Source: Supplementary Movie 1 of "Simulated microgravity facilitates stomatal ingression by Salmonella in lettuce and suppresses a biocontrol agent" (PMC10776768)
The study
The authors rotate young lettuce plants (Lactuca sativa, Black Seeded Simpson) in a 2-D clinostat at 2 or 4 RPM, or keep them upright and unrotated. They brush the leaf underside with Salmonella enterica Typhimurium or a mock treatment, and use confocal microscopy to measure stomatal width and bacterial entry. They also test a root-applied bacterium, Bacillus subtilis UD1022.

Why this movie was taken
The text cites it with the imaging of stomata after inoculation and rotation at 3, 6 and 9 h. It shows one stoma in a leaf; green is GFP-labelled Salmonella. The grey channel is not explained; leaves in that assay were fixed and stained with propidium iodide. The caption gives no rotation speed, time point or scale, and nothing is printed in the frames. It is not stated whether the 25 frames are a time series or a series of focal planes, so changes may be due to focus.

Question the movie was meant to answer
Where are the bacteria relative to the stomatal opening, and does their position or the opening differ between frames?

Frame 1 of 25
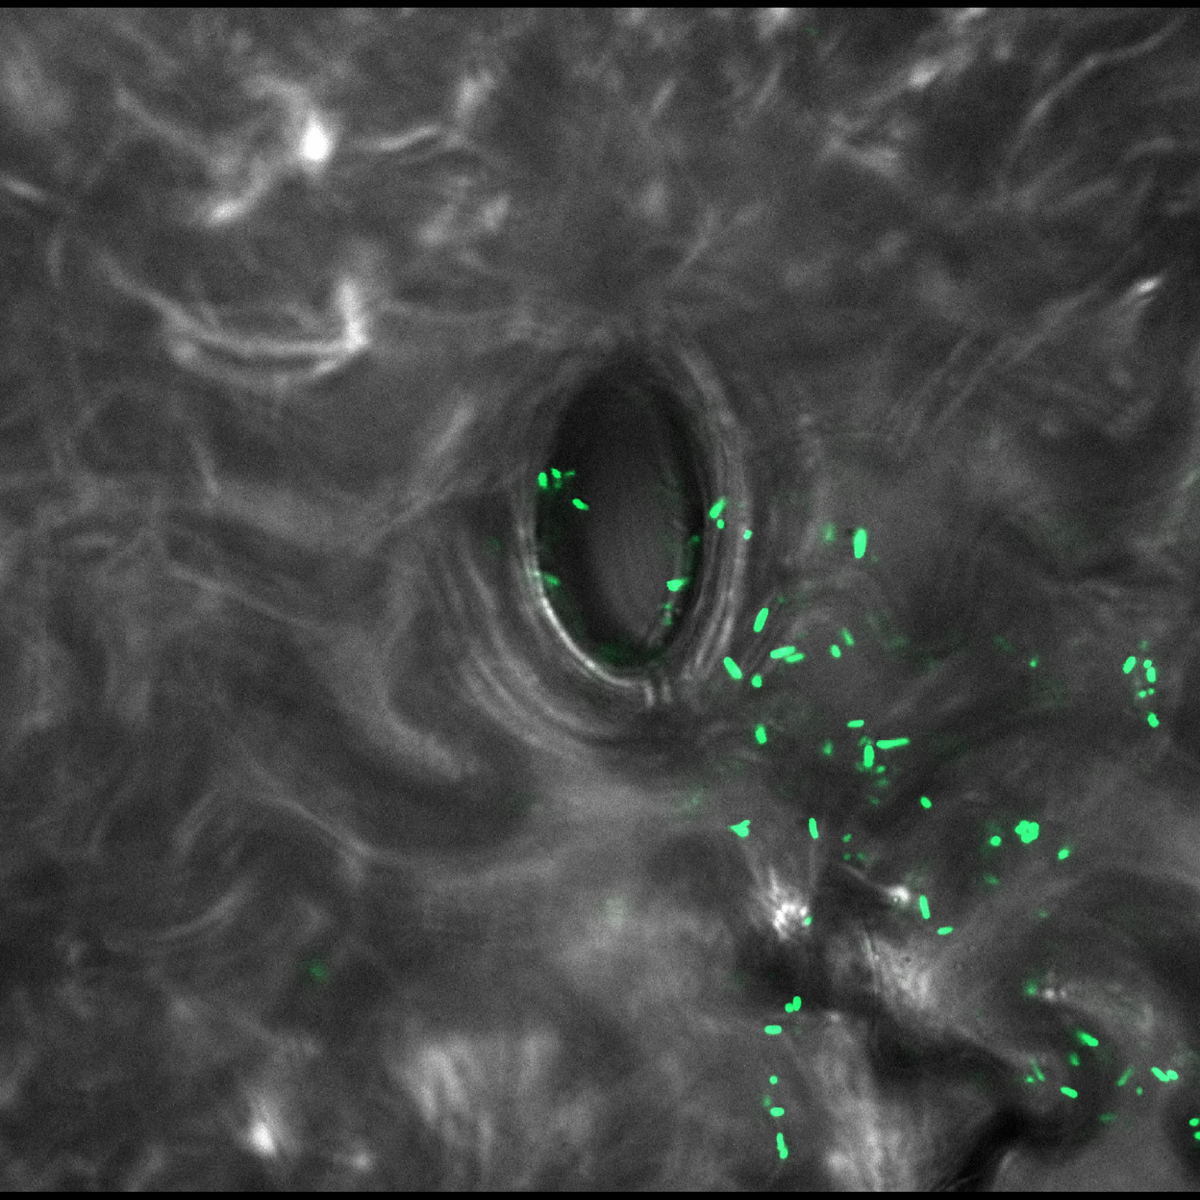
A stoma on a lettuce leaf is a gas-exchange pore formed by two guard cells, which bow apart as they take up ions and water and close the pore as they lose turgor. In other plants, guard cells also act in immunity: they detect microbial molecules such as flagellin and close, shutting bacteria out of the air spaces beneath. The study asks whether clinostat rotation, which disturbs the plant's sense of gravity, weakens that defence against Salmonella. This movie's treatment is unstated.

Here the stoma looks wide open, its guard cells curving around a broad oval gap with a sharp, ridged rim. That rim may be the outer cuticular ledge, so the narrower throat below could be less open. GFP-labelled Salmonella sit as single rods and small clumps, mostly on the epidermis to one side of the stoma, with a few on the guard cell there. Several more lie within the pore outline, close to its walls, leaving the centre nearly empty. Some are sharp and others blurred, so the cells occupy different depths. They have reached the pore, but one plane cannot show whether any have entered the leaf. If this leaf was fixed, as in the related assay, later changes would reflect depth rather than movement.

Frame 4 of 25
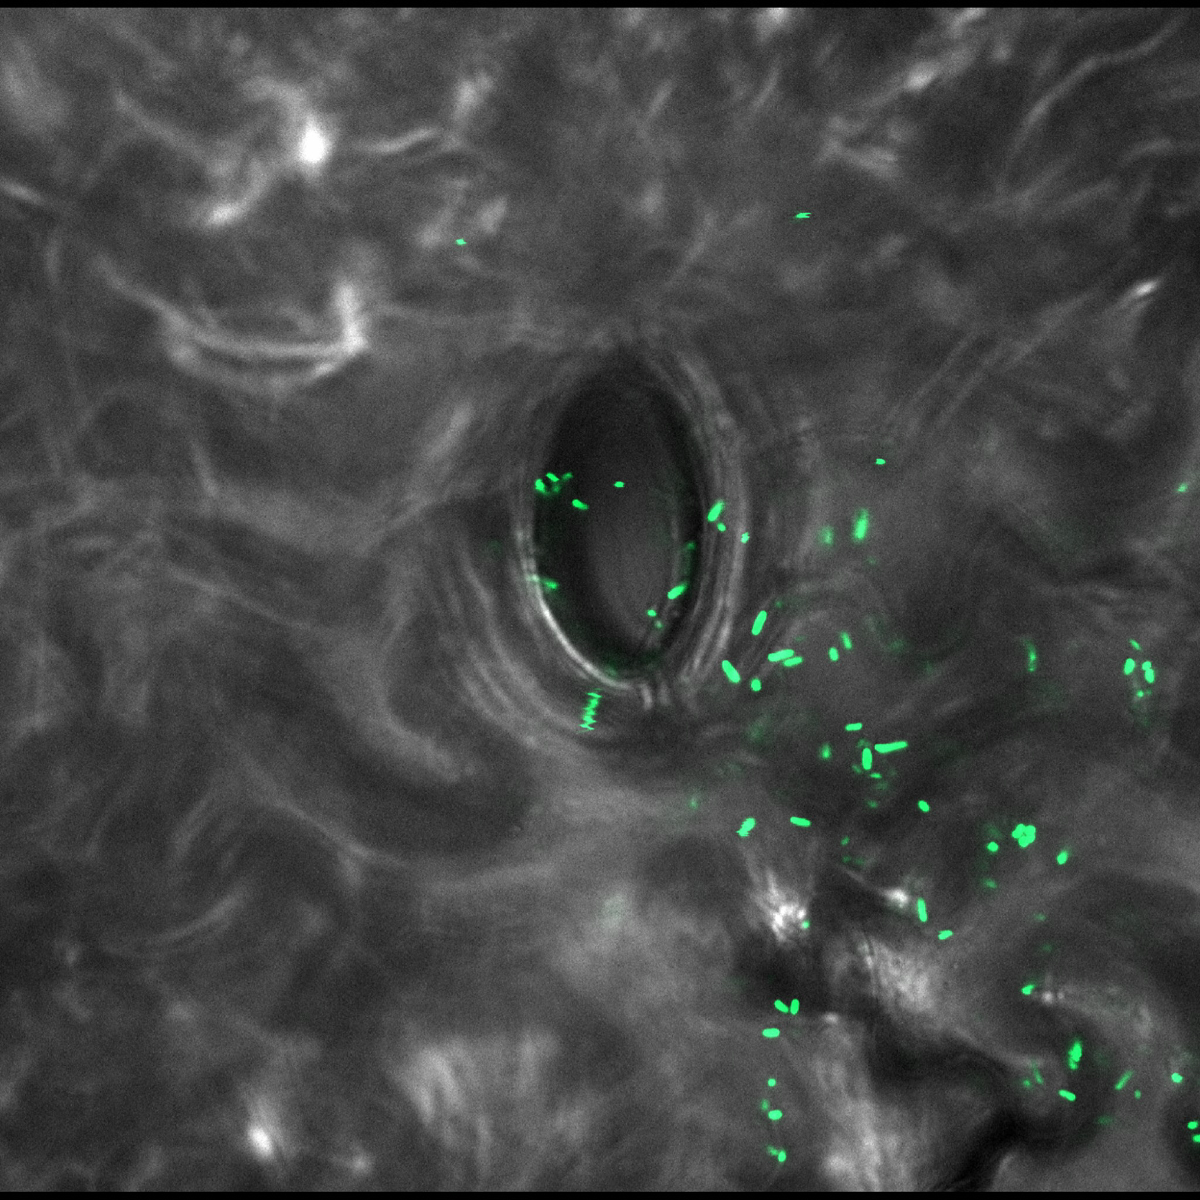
Some of these Salmonella are probably swimming, while others stay attached to the leaf. The guard-cell ridges and pore outline stay equally sharp, yet individual rods change from frame to frame, so this looks like a time series, and my suggestion that a fixed leaf was being stepped through depth now looks unlikely. Two neighbouring rods on the epidermis below the stoma repeatedly change angle about nearly the same spots, as if held at one point; flagellar rotation could drive this, though Brownian pivoting is possible. Another beside the guard cell turns, then leaves focus.

A zigzag trace on the guard cell at the pore's end is probably one wobbling bacterium caught line by line during the scan. Its side-to-side sweeps are fairly evenly spaced, which suits the body wobble of a swimming cell better than random jostling. Brief dashes elsewhere, including one in the pore's previously empty centre, probably mark passing swimmers. Most rods along the pore walls and the rosette-like clump hold position, suggesting adhesion. The opening keeps its width, so the guard cells show no closure here, and entry into the leaf remains unproven.

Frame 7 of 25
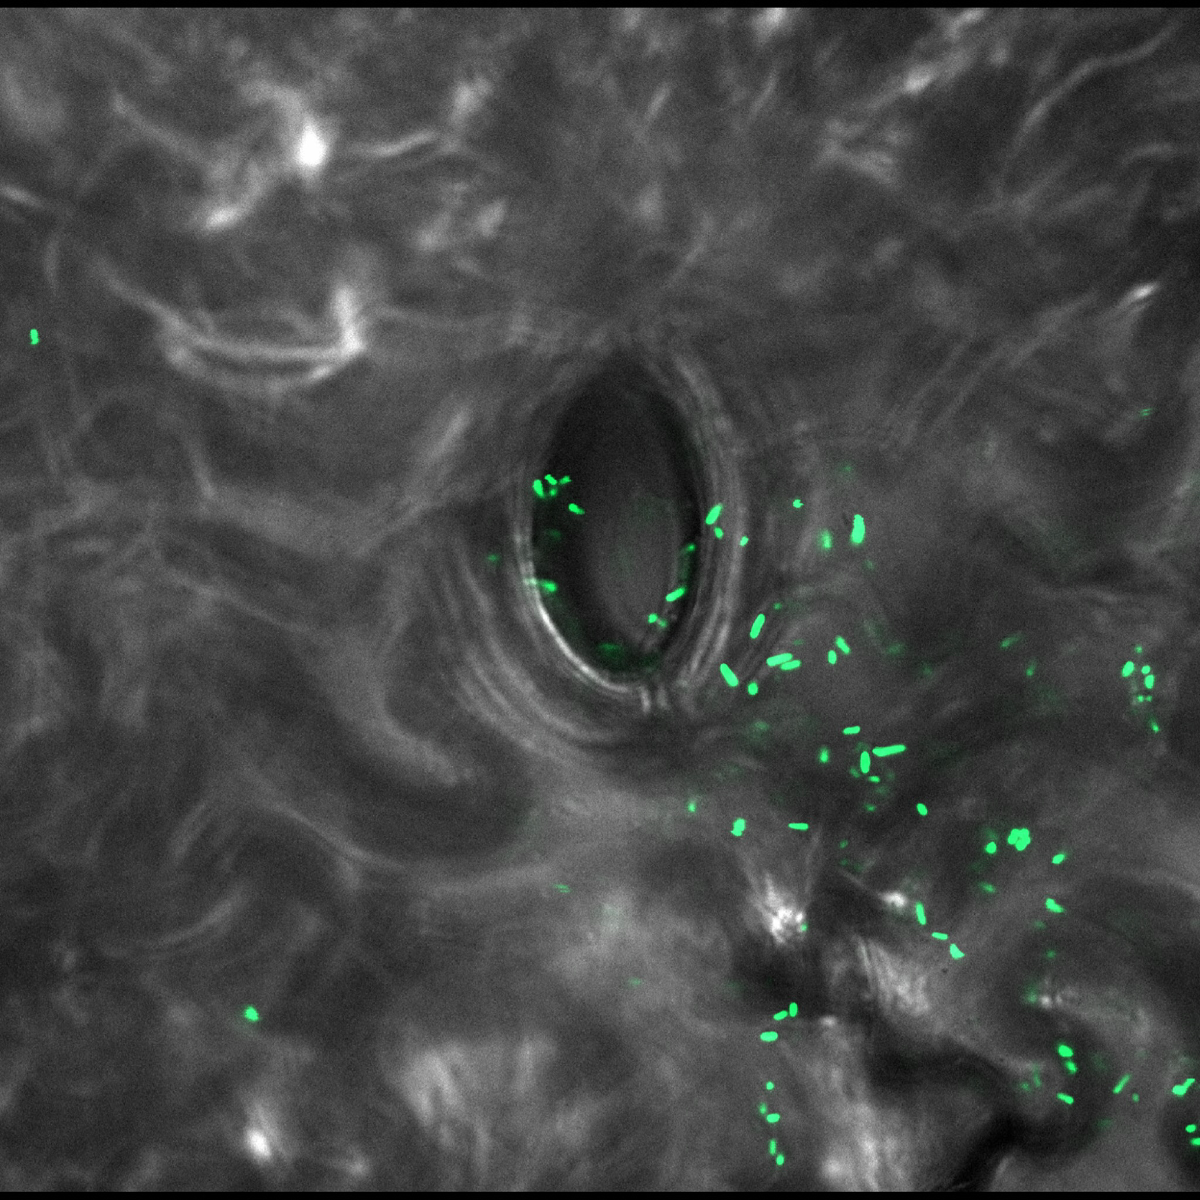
The Salmonella still behave as two populations, one anchored to the leaf and one moving freely, while the guard cells hold the pore at the same width. The zigzag trace at the pore's end and the dash in its centre are gone by the next frame, which supports reading them as bacteria in transit. Other cells appear briefly on the nearly bare epidermis across the stoma. Swimming needs liquid, so a water film, perhaps from mounting, probably covers the leaf.

Below the stoma, one rod swings from lying flat to nearly upright and back without leaving its spot, and a neighbour wobbles in place. This strengthens the case for tethering at one point, with flagellar rotation or Brownian motion turning the body. The clump inside the pore and most rods along its walls stay put, so no inward progress is visible. In other plants stomatal closure takes many minutes; if these frames are seconds apart, an unchanged opening says little about immunity.

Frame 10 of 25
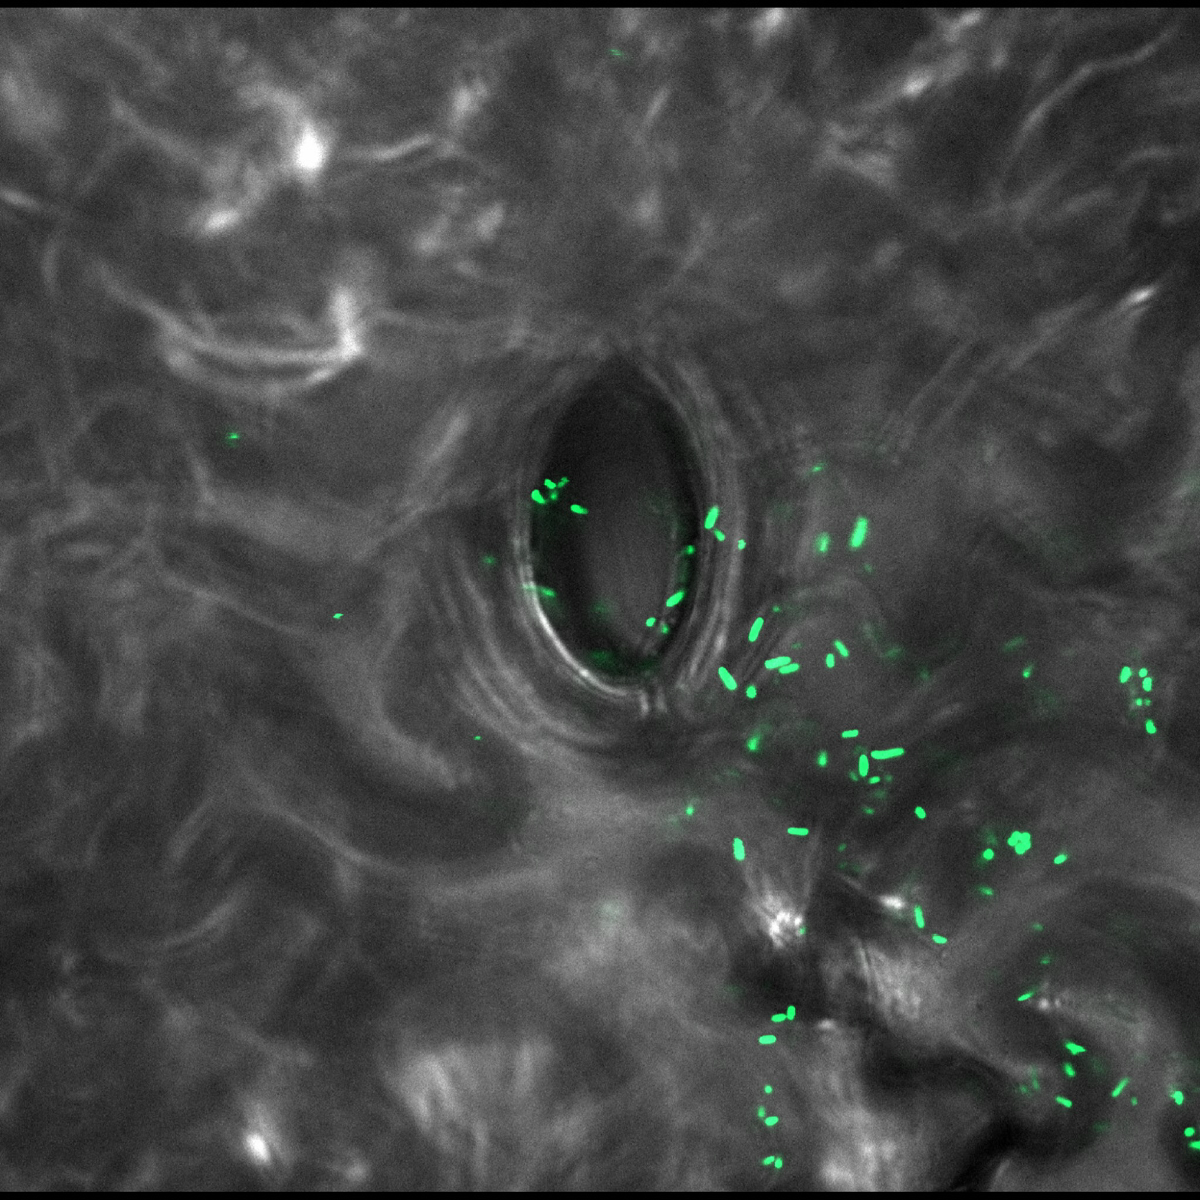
Contact with the leaf looks brief for some Salmonella and lasting for others. On the epidermis across the stoma, one bacterium lingers for three frames, shifting by about a body length and back, then disappears. It may have been loosely held before detaching, though tipping or drifting out of focus would look the same. Below the stoma, the third rod that lay beyond two fixed neighbours in frame 7 alone is already gone in frame 8, so it was probably a swimmer passing or briefly pausing there, not an attached cell that let go. In other bacteria, weak, reversible adhesion precedes firm attachment (PMC5491521).

The two pivoting rods below the stoma keep turning: one swings from a compact, foreshortened shape to nearly upright, while its neighbour tilts, shortens and lies flat again. Such irregular turning does not separate flagellar driving from Brownian motion. New small dashes on the bare epidermis suggest that swimmers keep passing.

Inside the pore, the clump and most wall-associated rods hold position, and the guard cells keep the opening unchanged, so there is still no visible entry or closure.

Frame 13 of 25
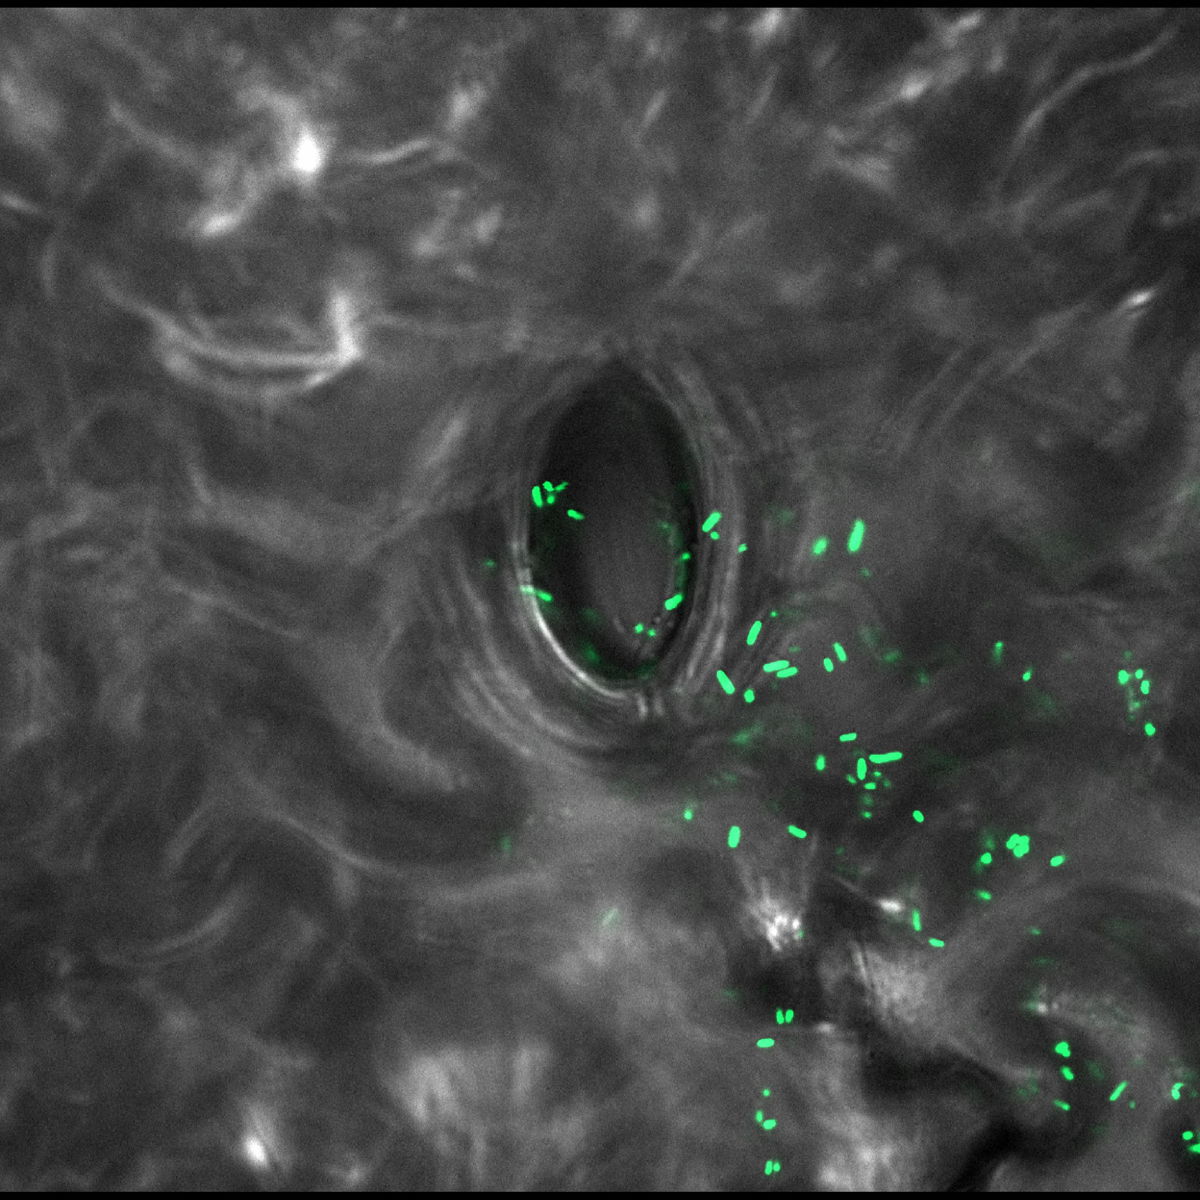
Attachment is holding these Salmonella in place without fixing their orientation, and several separate cells show it. In a close pair on the epidermis below the pivoting rods, one member swings from lying flat to upright beside its fixed partner, as it has done repeatedly since the first frame. Of the two known pivoters, one shrinks to a dot for two frames, probably standing on end with one pole held, then lies down at a new angle. The other tilts one way and then the other. Nearby rods stay still meanwhile, which argues against liquid flow turning them all together.

The dashes on the bare epidermis vanish by the next frame, as expected of passing swimmers, and a bacterium just outside the guard cells blurs away, probably into another depth. It occupies the spot where a cell turned and left focus at the start, so it may be the same held cell tipping in and out of the plane.

Inside the pore, two small cells near the lower wall shift together by less than a body length, too little to count as entry. The clump and other wall-associated cells remain, and the guard cells keep the opening unchanged.

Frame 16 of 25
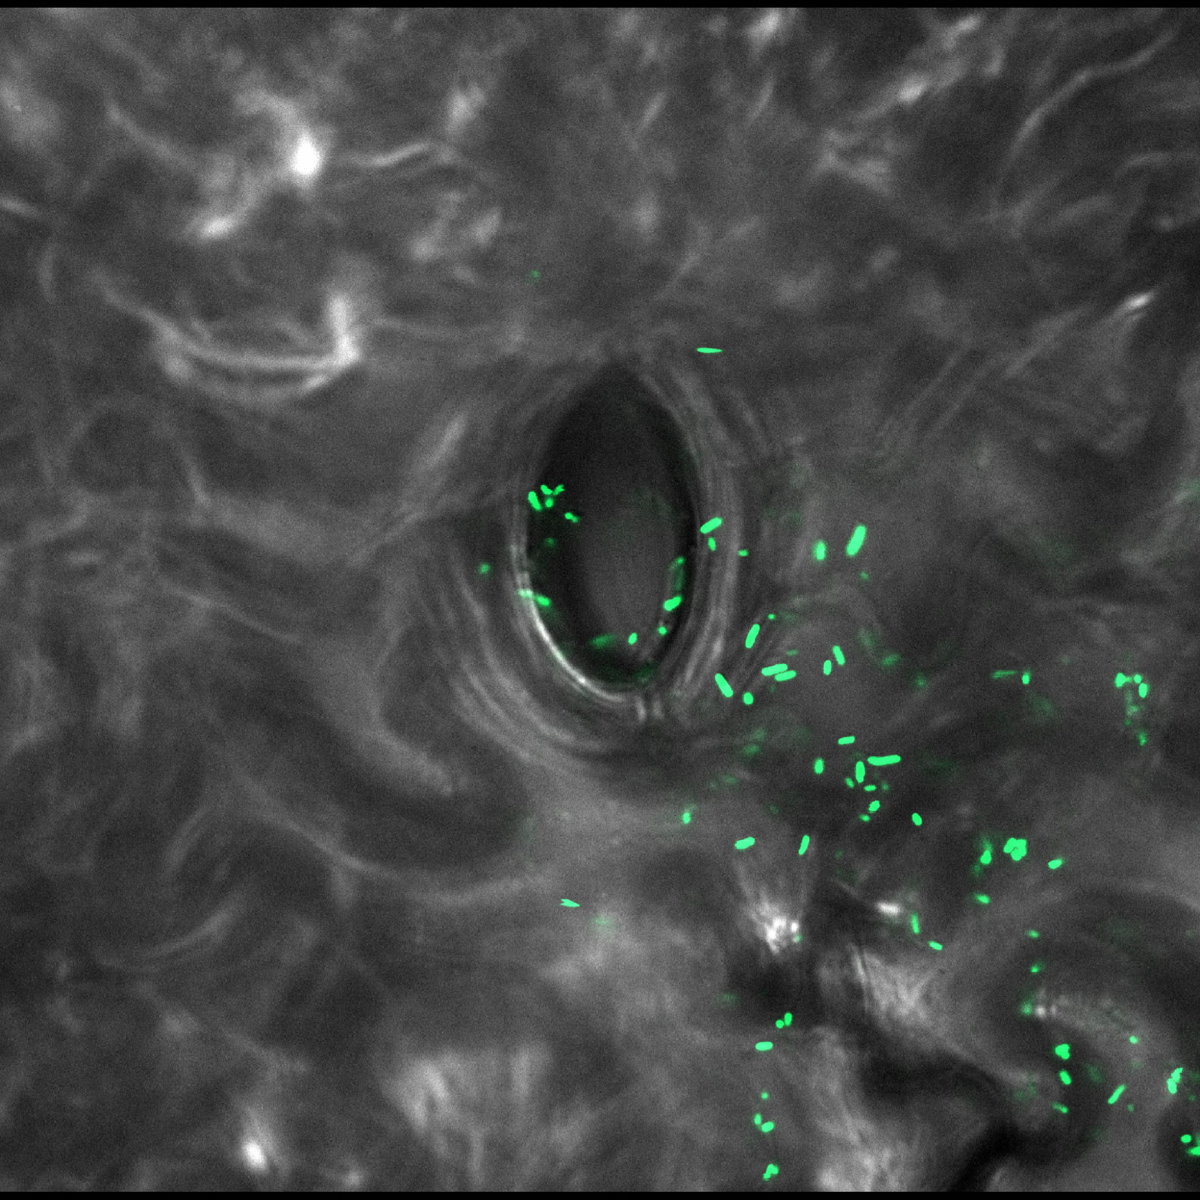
Some of these Salmonella come and go while others stay held, and the two can be hard to tell apart. In the cluster on the epidermis below the stoma, a faint spot is replaced by a sharp rod that stays for three frames. It may be a newly attached cell, though a held cell tipping into focus would look the same. On the sparsely occupied epidermis beyond the pore's lower end, a blurred cell keeps its spot, changes angle and slowly sharpens, so it is probably held. A new dash near it and another beyond the pore's upper end probably mark swimmers. A small spot on the guard cell opposite the dense side also brightens, so bacteria are not confined to one guard cell.

The two pivoters reorient in opposite senses: one goes from upright to flat over three frames, and the other from flat to upright within one. Their independence again argues against shared flow.

Inside the pore, the two small cells near the lower wall, which earlier shifted together, now separate by roughly a body length or less, so they are probably not joined. A blurred neighbour brightens, perhaps by changing depth. The clump remains, and the guard cells keep the same opening, so local rearrangement is visible but entry into the leaf is not.

